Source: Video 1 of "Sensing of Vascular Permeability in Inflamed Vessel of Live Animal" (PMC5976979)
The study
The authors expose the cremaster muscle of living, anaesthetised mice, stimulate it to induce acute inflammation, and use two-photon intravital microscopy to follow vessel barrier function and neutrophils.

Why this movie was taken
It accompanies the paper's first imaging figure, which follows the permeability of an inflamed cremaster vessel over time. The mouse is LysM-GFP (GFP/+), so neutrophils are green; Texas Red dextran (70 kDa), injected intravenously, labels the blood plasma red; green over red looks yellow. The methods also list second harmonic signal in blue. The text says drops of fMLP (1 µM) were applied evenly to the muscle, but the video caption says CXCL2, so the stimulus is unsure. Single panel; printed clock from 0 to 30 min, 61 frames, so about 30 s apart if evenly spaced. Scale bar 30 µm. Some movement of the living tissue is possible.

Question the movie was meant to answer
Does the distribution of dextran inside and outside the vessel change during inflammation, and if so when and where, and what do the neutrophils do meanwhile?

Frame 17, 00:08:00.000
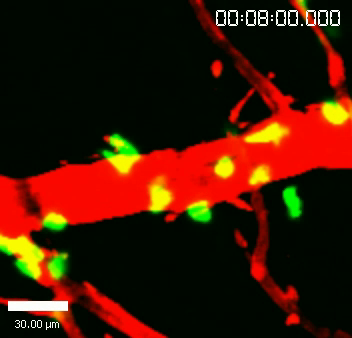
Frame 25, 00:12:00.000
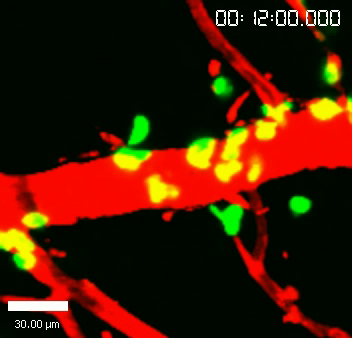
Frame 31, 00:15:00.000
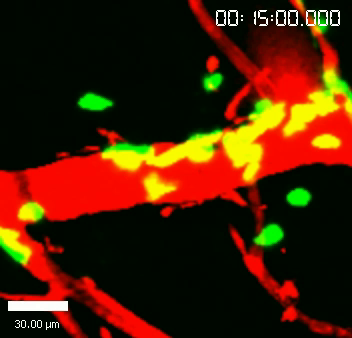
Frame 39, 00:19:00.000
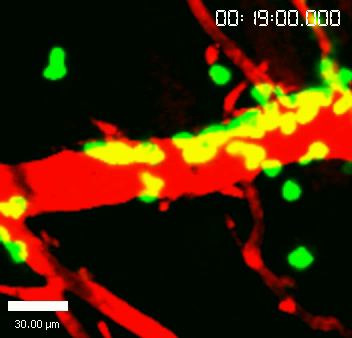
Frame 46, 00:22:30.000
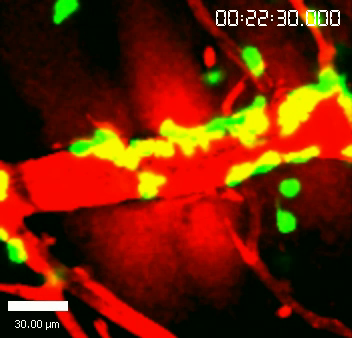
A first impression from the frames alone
Leaks seem to reopen at the same few wall sites, minutes apart. Seen: the faint lower-wall haze at 5:30-6:00 and the haze that becomes the 22:00 burst (first faint at 21:00) start at nearly the same distance from the side-branch mouth. Tissue beyond the side branch leaks faintly at 10:00-10:30 and fills again from 21:00. The upper-branch region leaks at 14:30 and again after 19:00. The notes treat these as separate events. Inference: the endothelium may have a few persistent weak points that open, reseal and reopen, with a small early leak predicting a large later one. Possible bases are tricellular junctions, pericyte gaps or sites of basement-membrane thinning.

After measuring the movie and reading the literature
Inflamed vessel leaks again at same spot
In an inflamed mouse muscle vessel, dye leaked briefly at one wall spot, faded from view for about 15 minutes, and then leaked more strongly from within about 5 micrometres of that spot; the source paper already reports repeated leakage at one site.

The first reader proposed that leaks in this inflamed venule reopen at the same few wall sites. Tests that would settle the cause could not be run: nothing labels junctions, pericytes or basement membrane, intensities are clipped at black, and there are only two vessels and no unstimulated control.

I registered the movie on four vessel landmarks and followed dextran just outside both walls. Two of six regions leak, clear from the display, and leak again; four do not.

The clear case is the lower wall just before the side branch. Dye appears at 5:30, fades at 6:00 and is gone at 6:30. Nothing is visible until 21:00, when dye returns and within a minute becomes the large burst. The two starts lie 1-5 µm apart depending on the band measured. At the tighter values a single match by chance is 3-6% likely; at the wider values it is not significant.

The second case, beyond the side branch, leaks at 10:00, clears, and returns from 15:30, growing from 21:00. Its brightest point is close to the image edge, so its origin may lie outside. The upper-branch region never emptied before brightening again.

The best reading is a locally weakened wall segment that opens more than once. A strong alternative is that dye fills the same strip of tissue each time: the strip lit early largely matches the one that holds dye late. 'Resealed' is an inference. The idea that a small leak predicts a large one is not a rule here: a separate early leak came first in 2 of 6 regions, and one further region had a faint haze that grew without a gap.

At the lower site a neutrophil was present during the first leak and squeezed out by about 13 min, and no green cell was in the site box at the second. This is one case.

In Video 2, one wall region flares about four times between 16 and 25 min while most of the sampled wall brightens once.

The finding is not new. The source paper states that leakage repeats at a consistent vulnerable point, mild first and larger later, and Fig. 3 plots it. Fig. 1c plots a box in this very movie, with a small bump near 6 min before the 22.5 min peak. Related papers describe neutrophil hotspots, or treat crossing and leakage as separate. Nine searches found no closer work on recurrent leak sites.

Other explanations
1. Fixed tissue channels (about 30%, or a contributor): dye may leave more widely and show in the same strip between muscle fibres. For: the strip filled at frames 12-13 (x about 186-230) and 43 (198-230) largely matches the lobe lingering in frames 50-60 (198-236), with dark gaps between lobes, and in 2 of 3 bands the haze centroids differ by 3.5-4.7 µm. Against: brightest columns sit at 210-212 (f12) and 209-210 (f43) in the two outer bands; the innermost band peaks at 221 both times but has only 14 usable columns. Fibres are not labelled.
2. Chance overlap (about 12%): single-site match p = 0.03-0.13.
3. Drift, focus or display artefact (below 5%): vessel landmarks stay in place across frames 11-14 and 42-44. But black is clipped to zero, so 'resealed' means below display threshold; 30 s sampling cannot separate resealing from clearance of dye.
4. Upper branch: incomplete clearance and spread from adjoining leaks.
5. Small early leak predicts a large later one: an early leak that cleared preceded the large one in 2 of 6 regions; upper middle had a faint haze from about frame 35 growing without a gap into the frame-40 leak; upper left, upper right and lower left had no earlier separate leak. Not supported as a rule.

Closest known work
Nearest: PMC5976979 (source, opened): same claim, and Fig. 1c plots the same two events. Left as new: registered origins in Video 1, the reappearance beyond the side branch, and one neutrophil exit between the two leaks. PMC6456621 (opened, passages): neutrophil entry and exit hotspots in cremaster vessels with 70 kDa Texas Red dextran; about cells, and the passages read did not report recurrent dye leak. PMC4737874 (opened, passages): RhoA and actin-confined pores prevent leak during diapedesis; notes leak sites often differ from transmigration sites. PMC9827561 (opened, passages): ICAM-1 hotspots limit leakage in vitro. PMC12579809 (opened, passages): review, leakage and transmigration uncoupled. PMC7190919 (opened, passages): local leakage drives reverse neutrophil migration. PMC3448630 (search result only): low-expression basement-membrane regions and pericyte gaps; candidate basis, untested here.

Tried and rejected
Whole-frame phase correlation was biased by leak and neutrophils in late frames; a landmark tracker hit its search limit and was widened. The upper-branch 'reopening' was rejected because signal never returned to zero. My own first statement that upper-wall leaks had no forerunner was wrong for upper middle: a faint haze is there from about frame 35. My first 1.3 µm separation was too tight. Tests that could not be run: labelled junctions, pericytes or basement membrane; unstimulated vessel; more vessels; z-stacks; raw unclipped intensities.

